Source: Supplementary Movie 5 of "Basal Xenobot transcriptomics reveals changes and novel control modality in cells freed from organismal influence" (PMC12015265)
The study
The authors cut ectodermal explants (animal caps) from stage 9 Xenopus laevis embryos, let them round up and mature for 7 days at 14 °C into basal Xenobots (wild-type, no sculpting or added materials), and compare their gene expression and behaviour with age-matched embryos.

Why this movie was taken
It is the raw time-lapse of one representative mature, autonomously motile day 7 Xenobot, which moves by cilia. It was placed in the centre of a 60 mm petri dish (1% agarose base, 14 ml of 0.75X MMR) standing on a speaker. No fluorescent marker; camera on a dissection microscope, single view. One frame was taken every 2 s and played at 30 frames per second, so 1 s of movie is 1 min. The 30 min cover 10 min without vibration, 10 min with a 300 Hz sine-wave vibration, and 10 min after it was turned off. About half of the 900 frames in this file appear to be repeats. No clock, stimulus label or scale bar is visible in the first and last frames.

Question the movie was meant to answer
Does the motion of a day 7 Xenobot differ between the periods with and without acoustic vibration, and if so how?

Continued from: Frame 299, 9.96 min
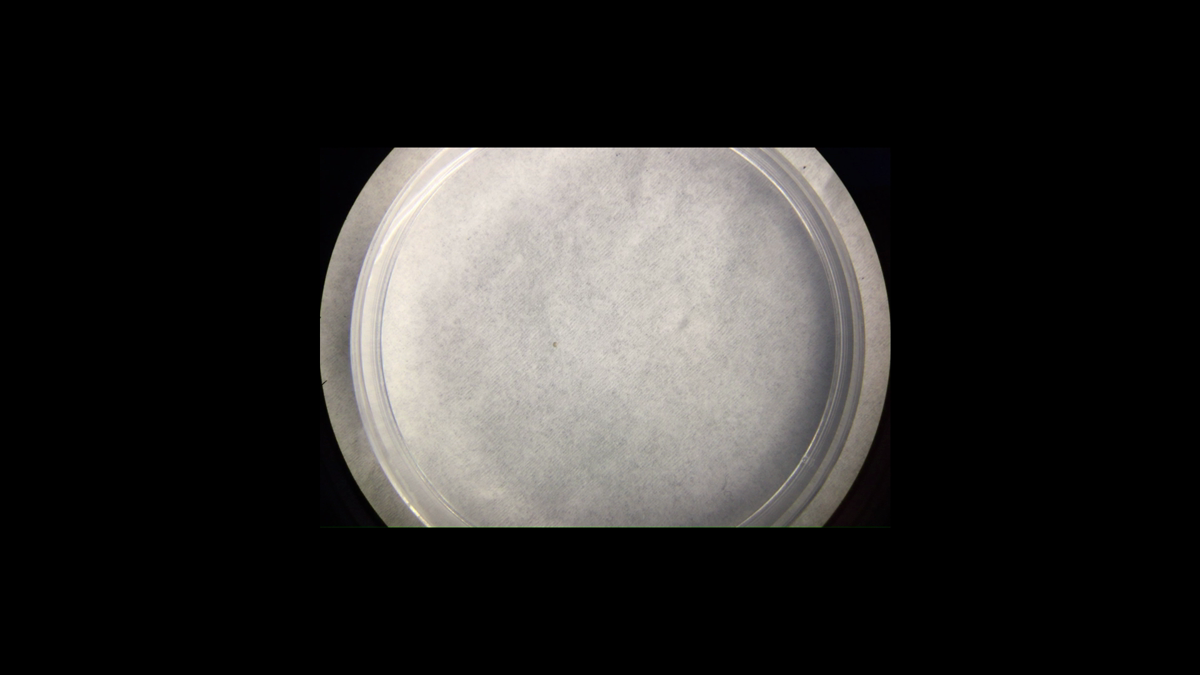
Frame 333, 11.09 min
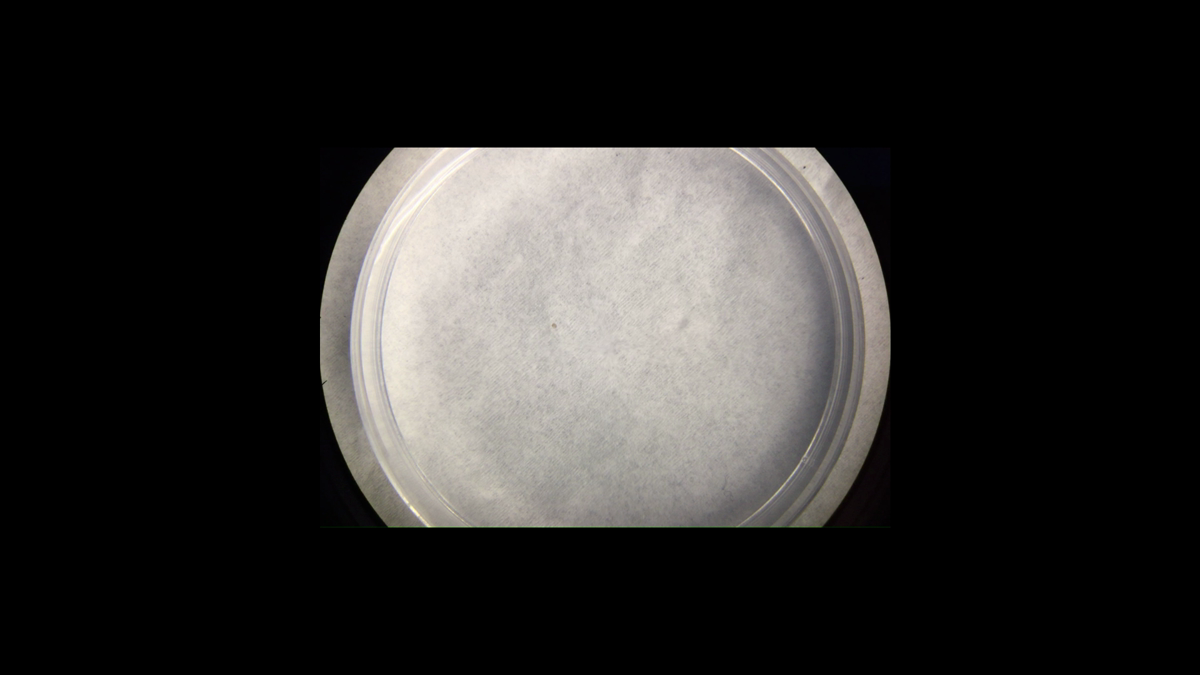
The Xenobot breaks out of its loop within about half a minute of the vibration starting and swims faster on a nearly straight line, so thrust, or something carrying the body, has changed. It covers about 2.2 mm net in 68 s, near 35 µm/s, rising from about 25 at sound-on to 39 by 10.6 min. Its path turns clockwise by about 80°, almost all in the first 40 s, and then hardly at all.

The fast side of its loop was due at about this time, so the first rise is partly expected. But the silent maximum was 28 µm/s, and the path never stopped turning. The body itself has not stopped: its paler side, which trails when it swims in silence, rotates on by roughly 130°, so by 11 min it points well to one side of its line of travel. Swimming at the silent speed plus a translation near 20 µm/s, in roughly the direction in which the silent loops advanced, accounts for this.

Such a sideways push looks more like flow, or lift off the agarose into moving medium, than stronger ciliary thrust, though no tracers show the flow. Mechanical stimulation can raise ciliary beat through calcium entry in airway epithelium (PMC5153504), so a cellular part is possible. The protocol keeps the sound on until 20 min.

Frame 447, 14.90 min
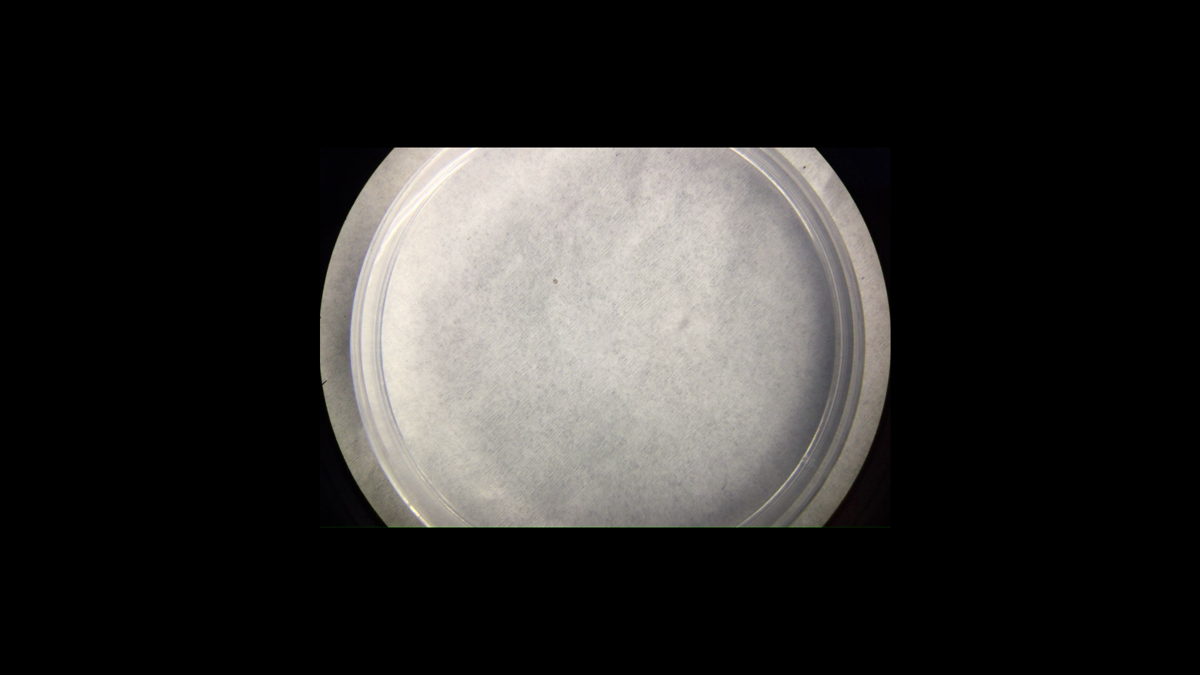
The Xenobot now makes lasting progress across the dish under vibration instead of circling in place, because its clockwise swimming is added to a steady translation. It travels about 6.3 mm in 228 s, near 27 µm/s, and ends about 5.2 mm from where it began. The path is straight at first while speed falls from about 33 µm/s to about 6 at 12.9 min. There the track makes a cusp: its direction swings anticlockwise by about 110°, then bends clockwise again as the body speeds up to about 42 µm/s at 13.6 min, and eases to 21 by the end.

The body keeps rotating clockwise through the cusp, as its trailing paler side shows, so the ciliary torque did not reverse. It nearly halts when it points against its direction of advance and is fastest when it points along it. Swimming at the silent 21 µm/s plus a translation of about 20 µm/s in one fixed direction fits the whole stretch. A change of beat in the cilia would turn with the body, so a push that keeps its direction in the dish favours passive carriage, such as acoustic streaming. The rotation itself is uneven, from about 0.7 to more than 4° per second, so the swimming is not simply unchanged.

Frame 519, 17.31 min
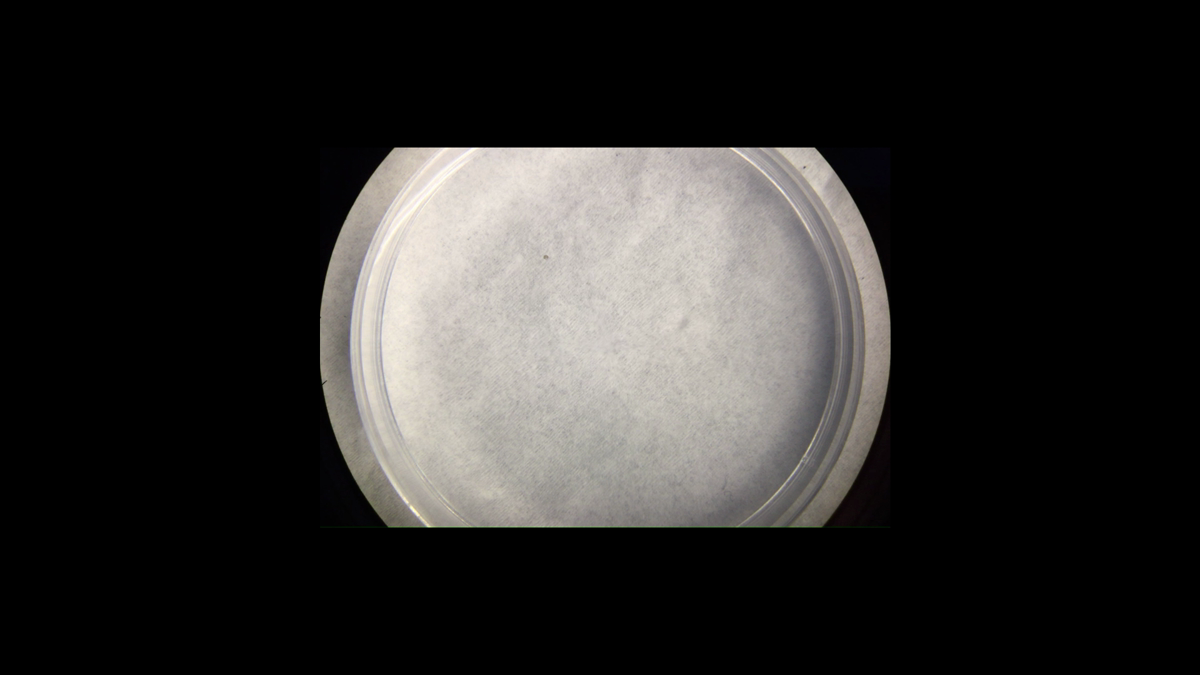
The Xenobot halts almost completely and then runs again under vibration, as expected if its cilia keep driving a clockwise circle while something carries the whole body along. It slows from about 21 µm/s to about 2 at 15.5 min and shows almost no net movement for some 20-30 s. It then sets off at a sharp angle to its old heading, bends clockwise, and reaches about 39 µm/s by 17 min. It ends about 3 mm away.

During the halt the body still rotates clockwise, at over 3° per second, and its trailing paler side shows that it points against the direction of advance. So the stop is two motions of about 20 µm/s cancelling, not a ciliary pause. The last such cusp came 2.6 min earlier, somewhat longer than the 2.1 min silent loop, because the body turns more slowly over much of the cycle. This favours drift, perhaps acoustic streaming, over lasting ciliary acceleration; slower turning could come from a tilt, altered beat or shear in the flow. Streaming should die well within a minute once the sound stops, restoring closed loops; an altered ciliary beat could outlast it.

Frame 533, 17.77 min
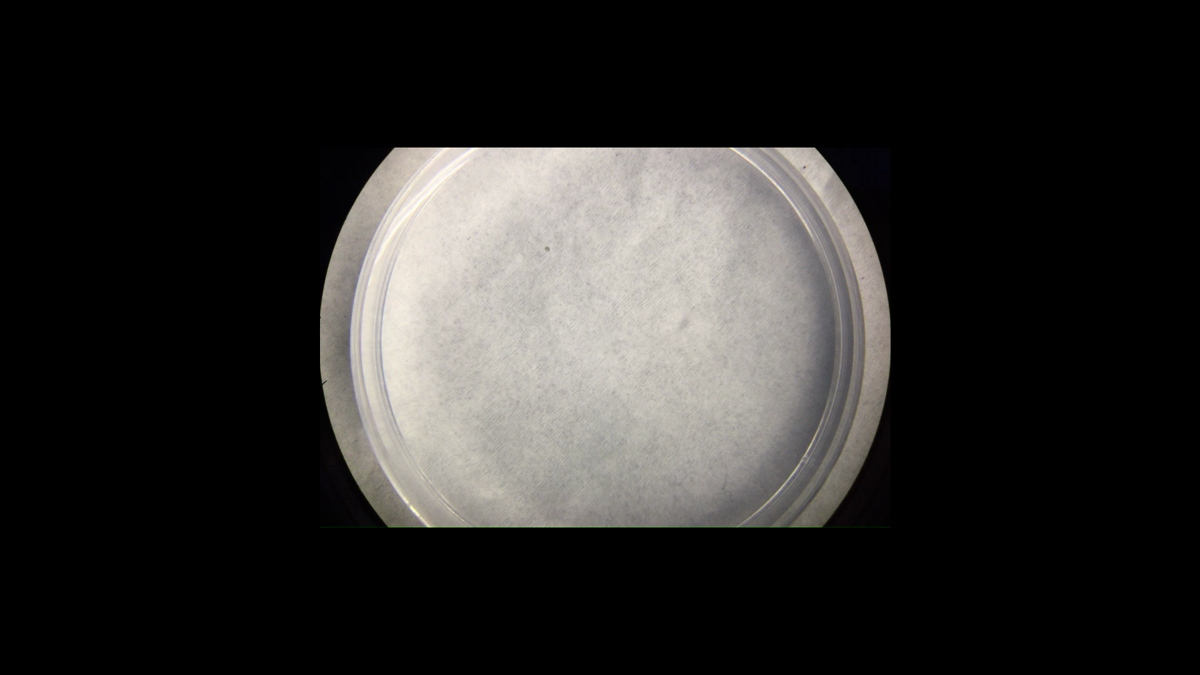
The Xenobot is still making a fast, open run under vibration, so neither its propulsion nor whatever has opened its loops has faded after nearly 8 min of sound. It covers about 1 mm, two body lengths, in 28 s. That is roughly 36 µm/s, against a mean of 21 before the sound, and its heading swings clockwise by only about 20-25°, 0.8° per second.

The body, read from its trailing paler side, is also turning unusually slowly, at well under 1° per second, and points some 30° clockwise of its line of travel. Swimming at the silent speed plus a translation near 20 µm/s, now nearly aligned, gives about the observed speed and this offset. Stronger ciliary thrust alone would not make the body travel partly sideways. What has changed most is the turning: at the silent rate of nearly 3° per second the body would soon face backwards and halt again, near 18 min; at its present rate it need not.

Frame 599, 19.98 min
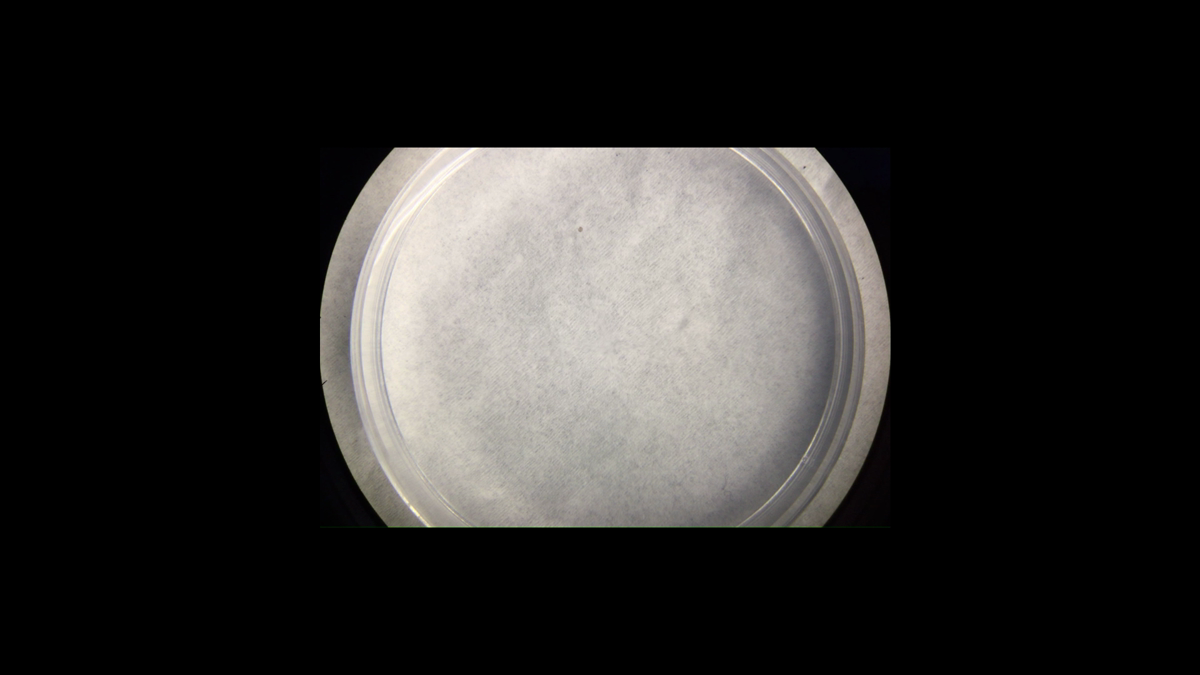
The Xenobot runs straight past the time when its next near-halt would have come, because its body hardly turns: the ciliary torque is now producing little rotation under vibration. It covers about 5 mm in 132 s, near 38 µm/s and never below about 35. Its path swings clockwise by about 75°, 0.6° per second, and its body turns only slightly faster, against nearly 3° per second in silence.

No halt has come for over 4 min, twice a silent loop, since the body never faced back against the translation. But a fixed drift no longer fits after about 18.2 min. Either the added 20 µm/s has itself swung clockwise by some 65°, as streaming that varies across the dish would, or the drift is unchanged and the body's own thrust, directed along its axis, has more than doubled. Faster ciliary beating could give the second, though it alone should raise torque too, so a tilt or a change in beat around the body would also be needed. Sound-off is due at 20 min; motion that stays fast or slow-turning well beyond it would favour a cellular response.

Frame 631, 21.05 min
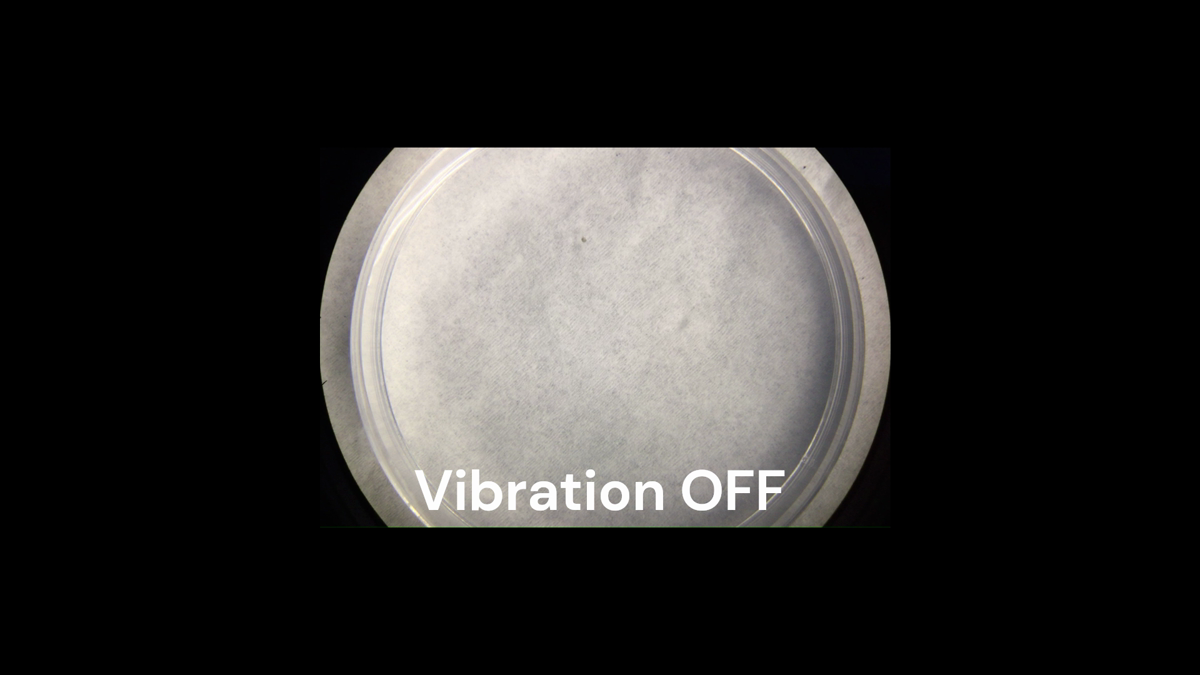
The Xenobot slows and turns more tightly within about 15-20 s of the vibration stopping, so the extra push needs the sound and its ciliated surface again sets the path. It travels roughly 1.7 mm in 64 s, falling abruptly from about 39 to 27 µm/s and then easing to about 22. Its heading swings clockwise by nearly 140°, some 2.1° per second against 0.6 before, on an arc about 1.4 mm across. Its body once more points along its line of travel.

The added translation near 20 µm/s has therefore largely gone, while the swimming that remains is close to the silent speed. Streaming in medium about 5 mm deep should fade in seconds to tens of seconds, as could a quick ciliary response, so the speed of recovery does not separate them. Turning has recovered less: the arc is still wider than the silent loops, and 2° per second is below the silent mean of nearly 3. Any such difference that persists would favour the cells, or the body's tilt, over flow.

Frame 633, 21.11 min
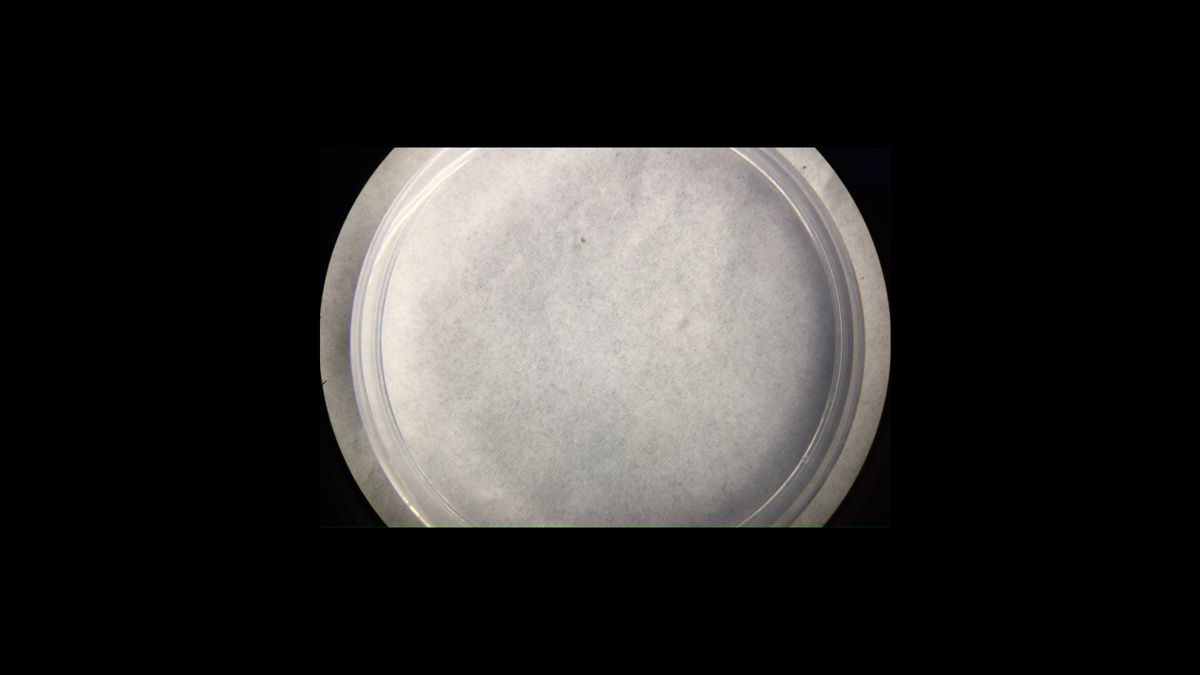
The Xenobot's behaviour does not visibly change in these 4 s. It shifts by about 0.1 mm, a fifth of its body length, which is what cilia driving it at about 22 µm/s, its speed just before, would give. Neither a stop nor a change in turning can be judged from so short a step. The "Vibration OFF" label disappears here, but by the protocol the sound ended at 20 min, so this is not a new change in stimulus.

The useful point is that about a minute after sound-off there is no abrupt jump or reversal of the body. Whether the ciliated surface has really returned to its silent balance of thrust and torque still depends on whether closed clockwise loops near 20 µm/s, about 2.1 min each, reappear over the next minutes.

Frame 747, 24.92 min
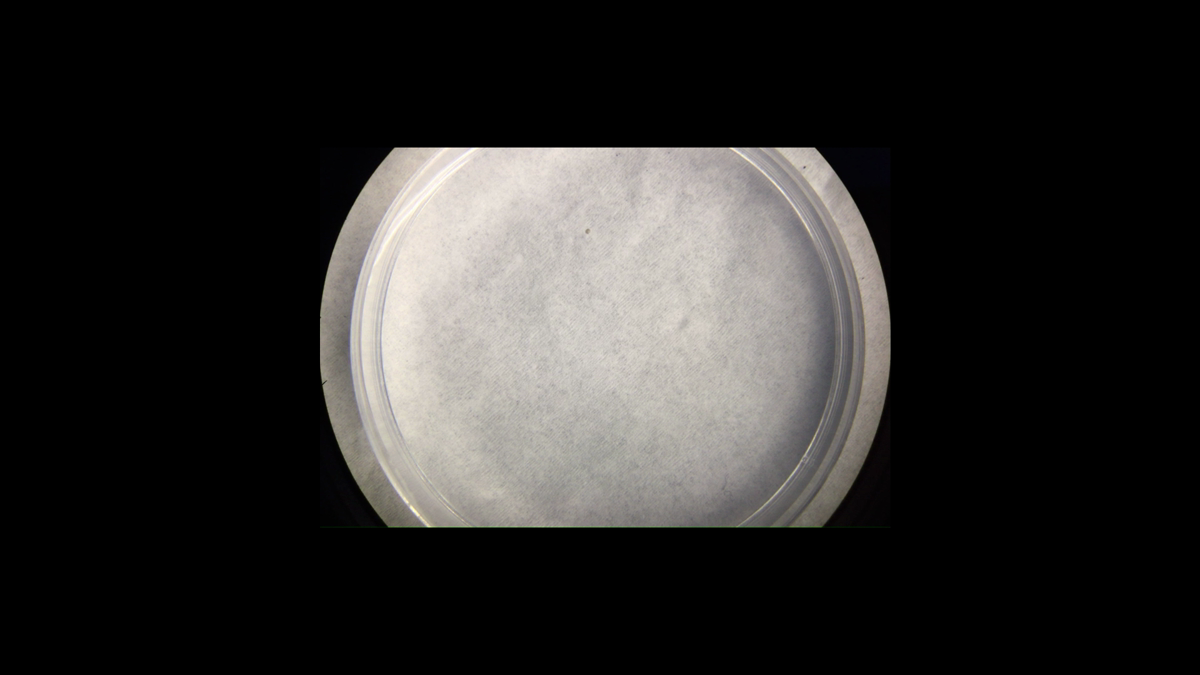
The Xenobot is looping clockwise again now that the sound is off, so its multiciliated cells supply thrust and torque in nearly their pre-vibration balance, but with slower turning. It travels about 5.4 mm in 228 s, near 24 µm/s, and ends only about 1.2 mm away. Its heading swings through about 1.2 turns, and its path crosses itself near 22.7 min, closing the first loop since the sound. The fast, open path was therefore reversible.

The loops are not quite the silent ones. The first is about 1.2 by 1.8 mm and the second about 1 mm across, and the body turns at about 1.9° per second against nearly 3 before the sound. Speed rises to about 31 µm/s near 22.4 min and falls to about 16 near 24 min; the slow phases, near 21.2 and 24.0 min, are 2.8 min apart rather than 2.1. Streaming should have died within a minute, so slower turning that lasts for minutes would suit a change in the body, for example calcium or ciliary beat settling slowly, or an altered tilt. That is a guess: one body could also change its turning spontaneously.

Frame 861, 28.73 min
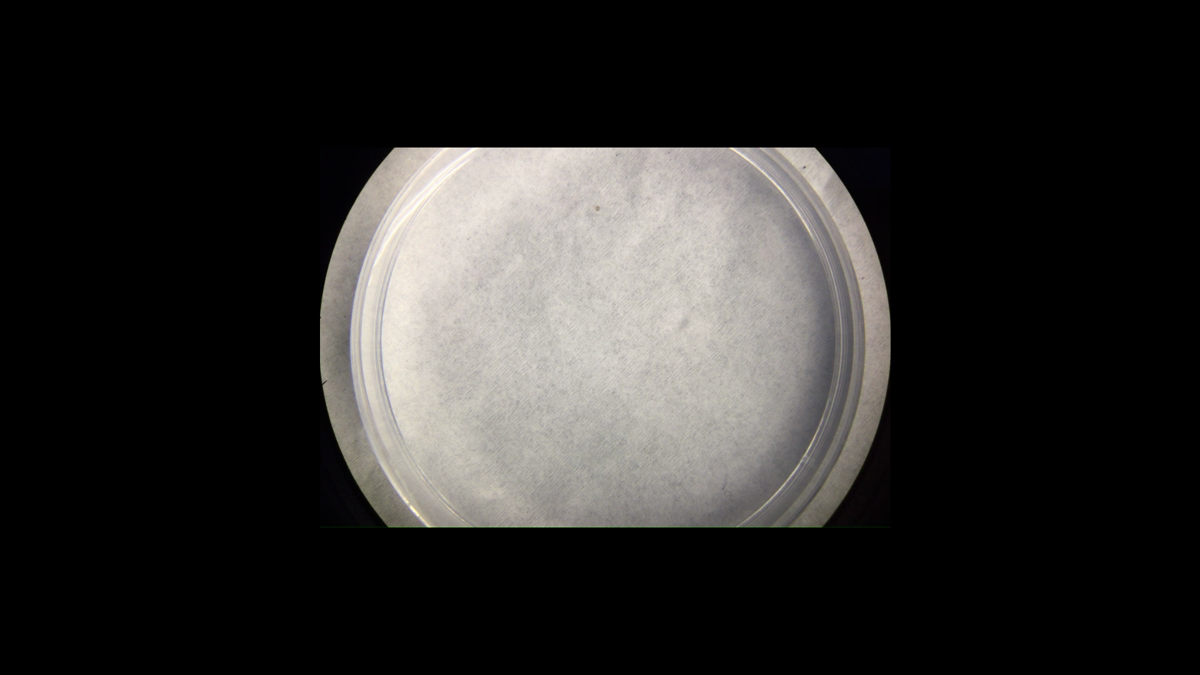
The Xenobot goes from a wide, slowly turning loop back to a small, quick one, so the turning torque of its ciliated surface seems to return to its silent level only now, near 27 min. It travels about 5.7 mm in 228 s, near 25 µm/s, and its heading turns through about 1.4 circles. Until about 26.4 min it draws a loose arc at about 1.3° per second. It then curls at nearly 4° per second and about 16 µm/s into a loop about 1.2 by 0.55 mm, and sets off again at up to 35 µm/s before slowing.

The slow phases near 24.0 and 27.0 min are still 2.9 min apart, against 2.1 before the sound; after about 26.5 min the body turns at about 3° per second, as in silence. A reduction in turning that outlasts the sound by about six minutes is too long for streaming, so it points to the body: ciliary beat settling slowly, or a changed tilt. Spontaneous variation in a single Xenobot is the alternative.

The body ends nearly 3 mm away, and it is slowest while reversing against that advance, as a tilted helix or weak drift would give.

